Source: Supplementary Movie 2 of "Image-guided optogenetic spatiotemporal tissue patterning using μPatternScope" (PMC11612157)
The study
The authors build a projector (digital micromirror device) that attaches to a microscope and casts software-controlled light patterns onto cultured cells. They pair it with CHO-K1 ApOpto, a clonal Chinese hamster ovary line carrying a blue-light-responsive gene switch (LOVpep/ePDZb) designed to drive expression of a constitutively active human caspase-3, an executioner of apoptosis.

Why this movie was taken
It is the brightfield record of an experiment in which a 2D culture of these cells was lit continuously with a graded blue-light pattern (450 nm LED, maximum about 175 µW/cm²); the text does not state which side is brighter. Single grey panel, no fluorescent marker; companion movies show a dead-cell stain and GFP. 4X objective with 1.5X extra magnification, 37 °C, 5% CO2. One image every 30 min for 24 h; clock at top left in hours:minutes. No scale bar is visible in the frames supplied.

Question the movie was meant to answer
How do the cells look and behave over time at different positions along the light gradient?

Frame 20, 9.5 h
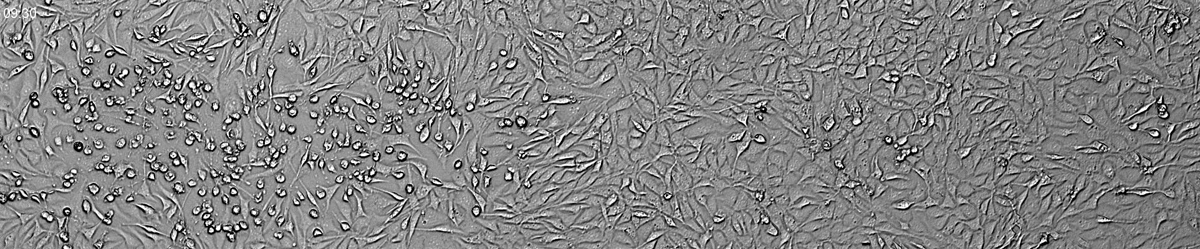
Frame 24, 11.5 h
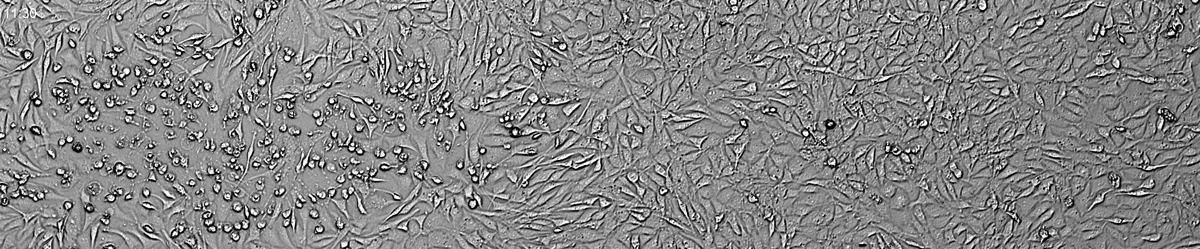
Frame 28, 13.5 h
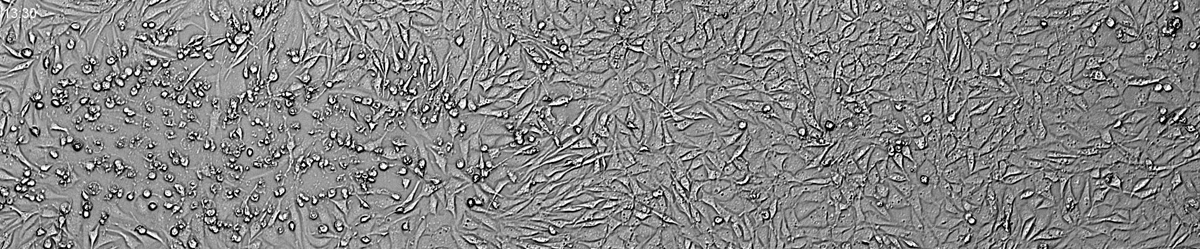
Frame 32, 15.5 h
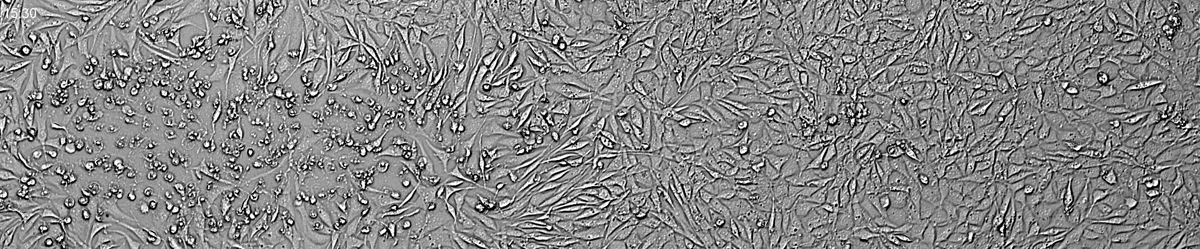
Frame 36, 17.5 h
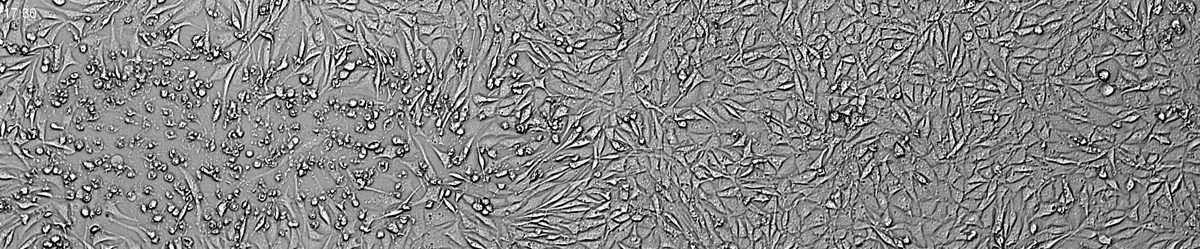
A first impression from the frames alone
A fan of aligned cells faces the emptied zone but does not refill it. Seen: from about 9.5-13.5 h cells at the border form dense parallel streams, many pointing toward the death zone, and remain so to 24 h while the corpse field stays largely open. Wound edges usually recruit cells into free space. Inference: entrants may be killed by stronger light, making the border a balance of immigration and killing that could also explain the stalled front. Alternatives are corpses blocking the way, sublethal retraction producing spindles, or alignment from crowding, some of which existed early.

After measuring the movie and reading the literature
Aligned cells at death border, cause untested
In one field, a patch of side-by-side spindle cells next to the light-killed area is real and was partly aligned before cells there died, but the border keeps moving outwards rather than stalling, and inward movement of cells is at most slight.

The decisive tests (light off, corpses washed away, a scratch, an unlit culture) cannot be run on these files, so what causes the aligned cells is untested. Everything below is one field of one experiment.

Light is strongest on the left (Fig. 3d) and cells die there first. At the lower right border a dense patch of parallel spindles stands out from mid-movie. It is real, since GFP shows it too: its order is 0.46-0.47 in 3 of 3 time blocks after 9.5 h, above the maximum of 0.40 among dim-half boxes. The upper half of the border shows 0.06-0.13 in 7 of 7 blocks.

The patch was partly aligned before cells there died. Order reached 0.39 at 1.5-4 h on a similar axis, with no dead spots at x 400-500 until after 4 h. But only 1 of 3 early blocks in this box, and 2 of 3 in the next, exceeds the dim-half 95th percentile. So early alignment explains some of the patch, and later sharpening is also real. Rising brightfield contrast exaggerates its onset. Cell axes do not generally point at the dead zone in the nearest 80 px of the lower border, but 80-140 px away a zone-facing signal rises late, to +0.24 over the border and +0.30 on the upper part. That speaks for a possible edge response; no null was made for it.

The zone does not refill, as the first reader said. The border does not stall: the cleared front moved outward in 4 of 4 row strips from 14 to 24 h, and dead spots at x 500-600 rose from 14 to 46. The authors' own counts agree (Supplementary Fig. S8).

Inward movement is slight at most. Velocity maps show essentially none. Tracks show none overall before 12 h, then -1.20+/-0.38 px per 3 h (67 paths), about 0.7 µm/h toward the zone; 3 of 3 late windows agree. Dim-half boxes in the same period stay within -0.57 to +0.47, yet reach similar drifts earlier. The tracker recovers imposed drift. No entrant was followed to death, so immigration balanced by killing is not shown.

The paper already presumes that cells migrate from dark to light and die after a delay. Radial alignment at a boundary without oriented migration is known in fibroblasts (PMC8478414). What remains is a description of one patch and a limit on inflow: low interest.

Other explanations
1) Immigration balanced by killing (about 20% as main cause). FOR: late drift toward the zone, 3 of 3 windows, and rising death at the border. AGAINST: 0.7 µm/h, near zero in velocity maps, similar-sized drifts occurred earlier in the dim half; front not stationary in 4 of 4 strips; 0 entrants followed from arrival to death. 
2) Alignment by tension or space at a new free edge (about 20%). FOR: order rises to 0.47 as the area opens; facing score at 80-140 px rises late, including on the upper border. AGAINST: partial alignment beforehand; no high order in the upper box; no facing signal in the nearest 80 px of the lower border. 
3) Corpses blocking entry (about 5%). Rows of corpses are seen, with bare patches between and some spread cells among them. Not testable without washing. 
4) Imaging artefact alone: excluded as a full account because GFP shows the patch, though brightfield exaggerates its onset. These causes can coexist.

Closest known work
PMC11612157 (source; passages opened): same idea of cells moving into light and dying late; differs in being presumed from end-point images of a sharp pattern. PMC8478414 (passages opened): rat embryonic fibroblasts align radially at a boundary, not caused by oriented migration toward or away from the centre; same point that alignment is not evidence of inward migration; differs in printed confinement and no killing, and its 3T3 cells did not behave alike. Openings only, not opened: PMC10754905 (optogenetic caspase-8), PMC8438606 (optogenetic non-apoptotic death), PMC13404738 (growth-driven gap closure). Left as unreported: only the description of one aligned patch in one field and the tracking limit on inflow; 8 title/abstract searches found no direct match, which is weak evidence.

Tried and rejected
Brightfield orientation: common angle from shading, replaced by GFP. Velocity maps: validated on imposed shifts, no coherent fan inflow. Overlapping tracks (late fan drift -1.07+/-0.27) replaced by non-overlapping ones. Kymographs along the fan axis: mostly near-vertical traces. Facing score by dead-stain density at 14 and 24 h: no near-border rule, mixed farther away, no null. Spread cells within the zone: seen, but survivor or entrant origin not established. My earlier statement that the alignment largely predates killing was narrowed because 2 of 3 early blocks lie within the null in the main box.

